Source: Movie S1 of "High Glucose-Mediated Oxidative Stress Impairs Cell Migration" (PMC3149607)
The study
The authors culture CHO.K1 cells, NIH-3T3 cells, mouse embryonic fibroblasts and rat skin fibroblasts in low D-glucose (5 mM), high D-glucose (25 mM) or an L-glucose osmotic control (25 mM), and compare steps of cell migration such as protrusion, adhesion and polarity.

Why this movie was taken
It is the low-glucose control for the protrusion experiments, paired with a high-glucose movie. CHO.K1 cells were kept 3 days in low glucose, then plated on fibronectin-coated glass (2 µg/ml for this cell line) under migration-promoting conditions at 37°C. No fluorescent marker is described; this is a single grey transmitted-light view, probably phase contrast with a 40× objective (the caption does not say). The printed clock runs from 0 to 1800 s (30 min) over 91 frames, about 20 s apart. No scale bar is visible in the first and last frames.

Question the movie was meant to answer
Over 30 min, how many protrusions does each cell form, where on the cell are they, and what becomes of each one?

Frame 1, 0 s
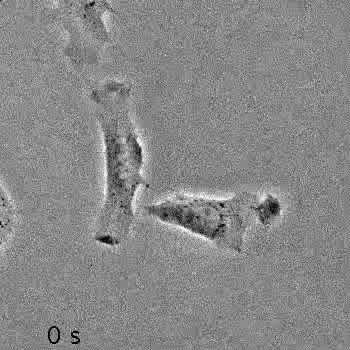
CHO.K1 cells crawl on fibronectin, which their integrins bind to give traction. In migrating cells generally, Rac-driven, Arp2/3-branched actin pushes out a thin lamellipodium. If new adhesions anchor it, the protrusion holds; if not, it lifts into a ruffle and folds back. Myosin II contraction then pulls up the rear. A cell that confines protrusion to one front travels persistently, whereas competing fronts pull against each other. This low-glucose control sets the baseline for protrusion number, position and fate.

The cells have already spread, and two appear to differ in polarity. The wedge-shaped cell looks polarized: its dense, organelle-rich body tapers to a probable tail pointing at its neighbour, while the opposite side flattens into a broad, organelle-poor lamella. A compact dark body sits just beyond that lamella; it could be a thick ruffle, a rounded fragment or something lying on the glass, and only its later behaviour can tell. The elongated neighbour has a thin lamella at both ends, each edged by a dark, thickened margin that is probably a ruffle or fold, so it may have two competing fronts. It also bears a short spike on the flank near the wedge cell's tip. One frame cannot show which edges are advancing.

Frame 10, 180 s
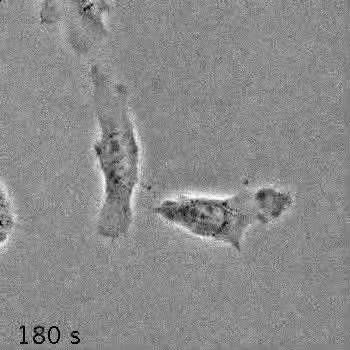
The wedge cell is moving along the axis set by its polarity: the front spreads outward while the tail tip pulls in, probably through myosin II contraction as rear adhesions release. The dark body now looks like part of this front, not a fragment or debris. It stayed compact and churning for about 2 min, then flattened outward into a paler sheet continuous with the lamella, which suits a thick ruffle re-spreading, probably on new adhesions. The lower corner stays put while the edge between it and the front curves inward, as expected for membrane under tension from a fixed adhesion.

The elongated cell adds a third protrusion site. A small dark bump appears at 140 s on its mid-body flank, away from the wedge cell, and grows by 180 s. Its lower ruffle fades by 120 s and that edge withdraws slightly. At the opposite end, one corner extends a narrow process toward the upper cell, whose facing lamella withdraws as another lobe appears on its far side; no contact is visible, so contact repulsion is unproven. The knob of the spike beside the wedge cell starts to leave the elongated cell after 160 s and moves toward the wedge cell's tail, so it may sit on a retraction fibre that linked the two cells.

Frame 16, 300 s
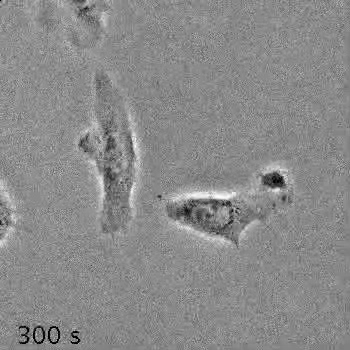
The wedge cell's front is cycling between spreading and ruffling while its rear follows. From about 200 s a thin sheet pushes out from the upper flank of the front. By 240 s it has a dark rim, and over the next minute that rim thickens and collapses into a compact dark body. Probably Arp2/3-driven actin kept extending an edge that was poorly anchored, so it lifted and folded. The older dark patch beside it shrinks, leaving pale lamella. The tail goes on retracting at about its earlier pace, and its thin tip collapses after 240 s to leave a blunt rear, which suits release of distal adhesions under myosin II tension. The knob that left the elongated cell's spike is drawn along behind this tail, as if on an unresolved retraction fibre. The lower corner still holds.

The elongated cell enlarges its flank protrusion: the bump present at 180 s pushes out a thin sheet with a jagged, dark rim by about 260 s, then rounds up into a dark-edged lobe. Its upper end loses its second corner and narrows to a single taper, and its lower end draws in slightly. With activity now on the flank as well as at the ends, its polarity remains unresolved.

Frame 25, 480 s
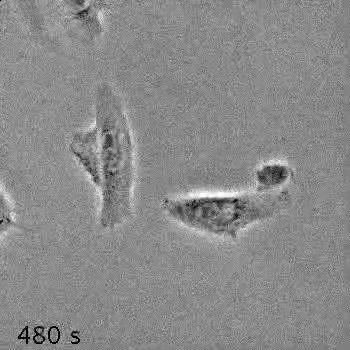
The elongated cell is shifting its protrusive activity from its ends to its flank. The side lobe stayed compact and dark for about 2 min. A thin process then appeared below it by 420 s, and by 480 s a broad triangular lamella fills the space between them. Arp2/3-driven actin probably kept pushing here until new adhesions let the sheet flatten. Meanwhile the upper tip withdraws clearly and the lower end slightly, as if the flank were outcompeting both, perhaps through shared membrane tension or Rac activity; its future direction remains open.

The wedge cell stops gaining ground at its leading edge, but its nucleus keeps moving forward at about its earlier pace, so the cell body closes up on a stalled front while the tail slows. The dark protrusion persists and enlarges on the front's upper flank without spreading flat, so it probably remains poorly anchored. The lower corner finally shortens, suggesting adhesion release or slippage. The knob that came from the elongated cell's spike is drawn up to the blunt rear, probably along an unresolved retraction fibre, so the wedge cell appears to be reeling in its last link to its neighbour.

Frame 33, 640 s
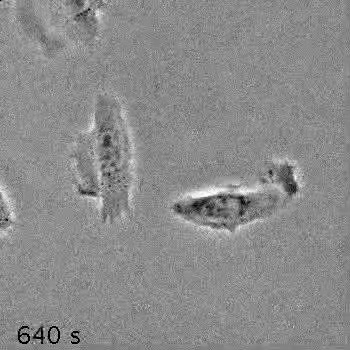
Both cells are reworking protrusions they already had, gaining little new ground. The wedge cell's dark ruffle splits into two lobes by 540 s, churns, then from about 580 s thins into a paler sheet joined to the front's leading corner, with one dark fold left at its edge. As with the first ruffle, folded membrane is probably re-spreading on new adhesions. The nucleus keeps creeping forward and the tail follows a little, so the body still advances behind its busy front. At 640 s a thin, faint edge also appears just outside the upper flank beside the nucleus, possibly the start of a new protrusion.

The elongated cell's flank lamella was less secure than I inferred at 480 s: it shrinks and darkens into lobes by 580 s, then re-spreads as a pale sheet with a sharp dark lower fold. It extends along the flank but not farther outward. The upper tip keeps withdrawing, and the lower end recedes into ragged spikes, probably retraction fibres at lingering adhesions. The nucleus drifts slowly toward the flank, by only a small part of its width in each interval, so repolarization is at most beginning.

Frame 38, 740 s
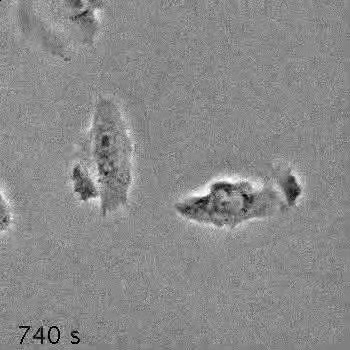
Both cells fail to hold the sheets they had just re-spread, so these protrusions are recycling rather than providing steady advance. The wedge cell's front thickens into two dark lobes by 660 s. These merge by 700 s, then shift slightly outward, with a pale veil beside them by 740 s. My 640 s inference of re-spreading on new adhesions was premature; any anchorage was brief.

The wedge cell also opens a protrusion beside its nucleus. The faint edge seen on the upper flank at 640 s broadens by 660 s, and by about 700 s this flank bulges and gains a thick, dark rim. This is probably a lateral ruffle built by local actin assembly; a contractile bulge of the cell body is possible. As it forms, the opposite edge begins to draw in toward the bulge and the tail moves forward again, suggesting renewed rear release.

The elongated cell's flank lamella withdraws from its upper part and collapses into a compact dark lobe, as expected if weak adhesions let it fold. Both cell ends still draw in, so no front has won. The upper cell extends a thin, dark-tipped point from its far lobe by 720 s.

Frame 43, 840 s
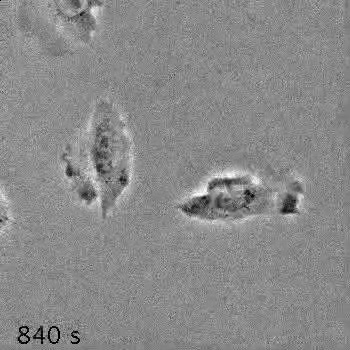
The wedge cell is redistributing protrusive activity along its front rather than advancing it. The dark ruffle spreads along the leading edge by 800 s, then concentrates at its lower corner by 840 s, leaving a paler lobe above. The outermost edge barely moves, so actin assembly and folding probably shifted sideways without lasting anchorage. The bulge beside the nucleus becomes a longer, dark-edged strip set off from the cell body, which favours a lateral ruffle over a contractile bulge. The body edge opposite this strip keeps drawing in and the last trace of its old anchored point disappears, while the tail tip gains only a little.

The elongated cell's collapsed flank lobe reopens: from about 800 s its upper corner extends outward, and by 840 s paler membrane links several dark folds, reaching beyond its previous edge. The ragged lower end loses one corner and narrows to a single taper, which may be becoming a tail. As that corner goes, a compact dark body appears just inside the opposite, wedge-facing flank from about 820 s, probably membrane bunching as adhesions there release, although a new fold is possible. The upper cell's thin point fades into a blunt lobe, so that probe was short-lived.

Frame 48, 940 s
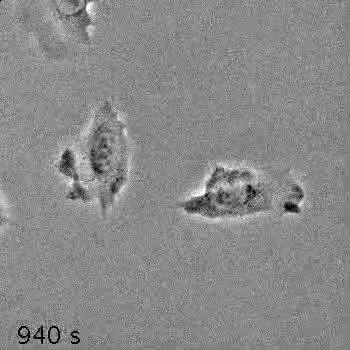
The wedge cell is putting its new outward growth beside the nucleus rather than at its front. The flank strip stays flat-edged until about 900 s. A thin spike then leaves its tailward corner by 920 s, and by 940 s that whole side has pushed outward into a ragged, dark-edged lobe. This supports a true lateral protrusion, probably driven by local actin assembly, that now competes with the front. At the front, the lower ruffle condenses into a small dark body while the upper lobe gains a curved, dark rim. The leading edge hardly advances and the tail holds.

The elongated cell shifts flank activity away from its tapered lower end. Its upper fold swells and reaches outward, while the lower lobe pales and shrinks, leaving a narrow bridge between them. The upper tip narrows and the opposite flank draws in slightly; the dark body inside that flank stretches along the margin toward the lower taper, as bunched membrane might during retraction. The nucleus continues its slow drift toward the protruding flank, while the lower taper stays where it is. This hints at turning, though the cell has not yet set a single front.

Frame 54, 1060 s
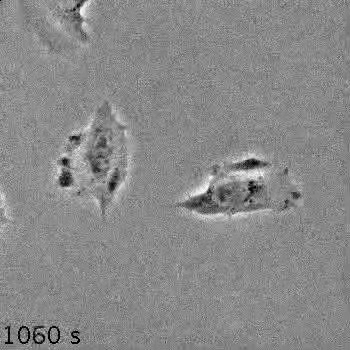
The elongated cell is consolidating its flank protrusion into a broader sheet. The lower lobe, paling at 940 s, first rounds into a dense ball by 980 s, then shrinks to a dot by 1040 s, so it folded up before being resorbed or flattened. The upper fold pales, condenses at the outer margin by 1000 s, then divides in two, and a third fold appears higher on the flank by 1060 s. Pale membrane dotted with granules now lies between these folds and the body, probably a lamella anchored well enough for cytoplasm to enter. The dark body along the opposite flank lengthens into a streak, which still suits membrane bunched at a retracting edge. The lower end thins into a tail-like point, but the nucleus shifts little in these 2 min, so turning remains incomplete.

The wedge cell's front loses its thick folds by about 1000 s and becomes a pale lamella with small dark spots, probably re-spread membrane, without outward gain. Its lateral ruffle instead moves outward and frontward, condensing into a dark spindle separated from the body by paler membrane. The tail holds, but the nucleus and the opposite edge shift a little toward this ruffle, so the lateral protrusion may already be gaining some traction.

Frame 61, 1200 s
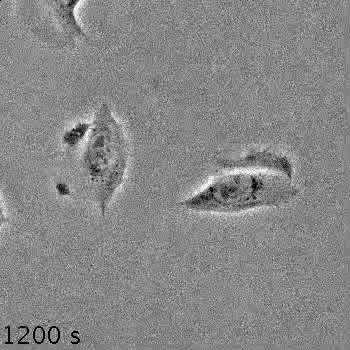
The wedge cell is extending its lateral ruffle toward the front while its old leading edge fades. The dark spindle stretches frontward from about 1100 s, and by 1160 s its far end widens at the front's upper corner. By 1200 s it forms a long, scalloped band curving around that corner. Actin assembly probably spread along the margin from the flank, merging two competing protrusion sites. Meanwhile the original front loses its small folds, narrows and draws back slightly. The tail tip moves forward and the nucleus follows modestly, suggesting renewed rear release under myosin II tension.

The elongated cell concentrates activity at the upper part of its protruding flank. The highest fold enlarges into a broad dark lobe, whereas the lower folds merge, pale by 1120 s, then recondense into a small dark body. Its opposite flank smooths into an arc, and the dark streak that lay inside it for about 5 min disperses, as if becoming a quiet rear. The nucleus keeps up its slow drift toward the protruding flank past a lower tip that stays put, so the cell is shifting sideways even though both tapered ends still mark its old axis.

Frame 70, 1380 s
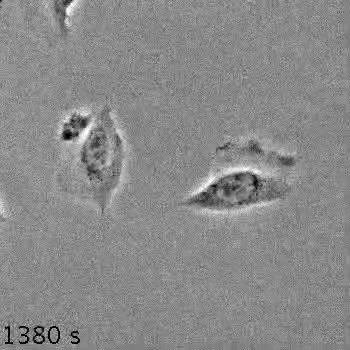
The wedge cell is converting its flank ruffle into a spread lamella. The thick band first gathers at the front's upper corner, breaks up and pales by 1280 s, and by 1380 s a pale sheet reaches farther outward, with only small dark folds along its rim. Folded membrane probably flattened as actin pushed the edge out, perhaps over new adhesions, though earlier sheets here did not last. The original front keeps narrowing and drawing back, consistent with its being outcompeted, but the tail and nucleus shift only slightly, so turning toward the flank is not complete.

The elongated cell keeps one flank ruffle and loses the other. The lower dark body stretches along the margin, then shrinks away by 1380 s, leaving pale lamella; the upper lobe enlarges and becomes clumped and patchy, probably from repeated folding. The nucleus continues its slow drift toward this flank while the opposite side draws in slightly, strengthening the case for turning. A dark streak along that opposite side from 1360 s may be membrane bunching during retraction or a new fold. The upper cell's near tip withdraws.

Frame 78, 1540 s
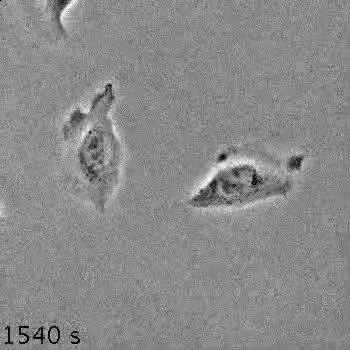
The elongated cell reopens a front at its upper tip, so the turn toward its flank that I favoured at 1380 s is no longer secure. From about 1460 s, this previously withdrawing taper pushes away from the body; by 1520 s it is a forked, dark-edged process, which closes up at its tip by 1540 s. The flank ruffle meanwhile pales and shrinks, as if actin assembly or membrane is being shared between competing sites, though the nucleus still edges slightly toward the flank. The lower tip holds.

The wedge cell fails to keep its flank sheet fully spread. The tailward fold condenses into a dense ball by 1440 s, splits by 1480 s and dwindles to a dot, while the sheet's outer margin draws inward. At the other end, the front's upper corner thickens into a compact ruffle and persists, probably with little anchorage. The tail advances and the cell body shifts toward the flank, suggesting that myosin II tension is releasing rear adhesions while the remaining lamella provides some traction.

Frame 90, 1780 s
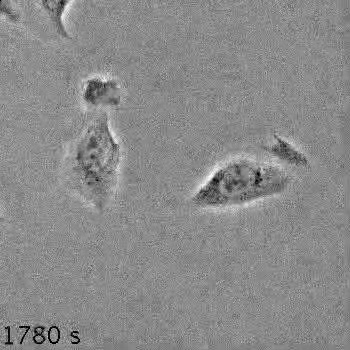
The elongated cell now concentrates ruffling at its upper tip while its body still shifts slowly toward its flank. The flank ruffle fades by about 1620 s, but a pale, quiet lamella with a clear outline remains along the lower flank, so this sheet flattened and probably stayed attached rather than being withdrawn. The forked tip swells into a dark head, opens into two folded edges at 1620 s and condenses again. By 1780 s it is broad, with one side thinning, and is joined to the body by a pale neck. Actin assembly has probably moved here, perhaps through competition for Rac activity or membrane. The nucleus does not follow the tip; it drifts slightly flankward as the opposite edge draws in and the lower tip stays put, so protrusion and body movement point in different directions.

The wedge cell also ends with one prominent ruffle. Its tailward dot and flank sheet fade by about 1620 s, leaving the ruffle at the front's upper corner. This stays compact until about 1660 s, then stretches along the margin into a spiky-ended spindle, probably still folded and weakly anchored. The tail tip creeps forward while the nucleus hardly moves, suggesting slow rear release. Neither active front has proved stable.

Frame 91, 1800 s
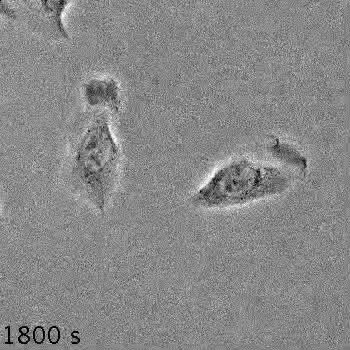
The protrusions are still remodelling as the movie ends, but neither cell gains ground in these last 20 s. In the wedge cell, the ruffle at the front's upper corner smooths and pales along its middle, leaving dark folds at both ends, so the membrane between them is probably starting to flatten. Earlier sheets here collapsed within minutes, so this does not show lasting adhesion. In the elongated cell, the thinner side of the upper head darkens again and a small point appears at its body-facing corner, suggesting continued folding. Nuclei and tails hold; the crisper cytoplasm is an image-quality change.

Over 30 min, each cell built several protrusions at its ends and flank, and most folded, briefly re-spread or were resorbed. The wedge cell's nucleus still travelled more than its own length, forward and toward the flank that protruded, and the elongated cell's nucleus drifted most of a nuclear width toward its protruding flank even as its active front moved to the upper tip. The ruffles therefore did not predict travel one by one; stable anchorage was probably limiting. Any glucose effect requires the paired movie.

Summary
CHO.K1 cells probably push out thin sheets by actin assembly, grip fibronectin through integrins and pull in old edges by myosin II contraction. Sheets that fail to anchor probably lift and fold into thick, dark ruffles; in other cells, lamellipodia that lift rearward as ruffles drive migration less efficiently [PMC7239657].

The wedge cell began polarized. Its front ruffle re-spread by 180 s, but new folds formed by 300 s, and later sheets there collapsed. From about 640 s a thin edge, then a thick ruffle, formed beside the nucleus. This ruffle extended toward the front's upper corner by 1200 s, spread by 1380 s and was reduced to one corner ruffle by about 1620 s. The tail crept forward, and the nucleus moved more than its own length, first along the front-tail axis and then also toward the protruding flank. Early on, a knob on a spike of the elongated cell was drawn across to the wedge cell's tail (160-520 s), probably on a retraction fibre between the cells.

The elongated cell began with ruffles at both ends, then protruded from its mid-flank from 140 s. Flank ruffling lasted until about 1620 s, overlapping a reopened upper tip from about 1460 s; part of the flank lamella stayed spread to the end. Both ends drew in before the tip reopened. The nucleus drifted toward the flank throughout, by most of its width, past a lower tip that barely moved after 740 s.

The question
The movie answers this partly. I count roughly three or four protrusion sites in the wedge cell (front, upper front, lower-front corner, lateral flank) and four or five in the elongated cell (both ends, two or three along one flank, then the upper tip again). A dark body on the elongated cell's opposite flank (about 820-1200 s) is more likely bunched membrane than a protrusion, and is not counted. Splitting and merging ruffles make exact counts arbitrary. Most folded, re-spread briefly and were resorbed or handed over to a neighbouring site; the elongated cell's lower flank lamella is the clearest one that stayed flat. At 1800 s each cell has one prominent ruffle, still unsettled. Frames at 0, 480, 940, 1380 and 1800 s show the positions; intervening frames show the fates. Adhesion is inferred, and only two cells are fully followed.

In the paired high-glucose movie, two fully visible cells keep several arms out in different directions, and their nuclei end about a third of a nuclear width or less from where they began, less than either cell here. With two cells per movie, this suggests a difference but cannot establish a glucose effect.

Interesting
1. The wedge cell's lateral ruffle shifts from beside the nucleus (940 s) to the front corner (1800 s). Protrusive activity may travel along the margin as a Rac or actin wave. The displacement is clear; the mechanism is a guess. Image a Rac biosensor with an actin marker, tracking positions relative to the glass.

2. The wedge cell's tail advances farther than its outermost front, so the cell shortens, and the elongated cell's body also shortens from both ends. Contraction may outpace anchored spreading. I am fairly sure of the shortening, unsure of the cause. Test traction forces, paxillin and mild myosin inhibition across fibronectin doses.

3. Ruffles repeatedly condense into compact bodies, some shrinking to dots (elongated cell at 1040 s, wedge cell by 1540 s). They could be flattening, being resorbed or closing into macropinosomes. No internalized vesicle is resolved, so uptake is speculative. Test fluorescent dextran uptake with a membrane marker, and interference reflection for contact with the glass.

4. The elongated cell's body drifts toward its flank even while its most active ruffle is at the upper tip. A quiet, flat lamella may give more traction than a busy ruffle; the drift is measured, the cause is a guess. Test with paxillin imaging and traction forces under both protrusions.

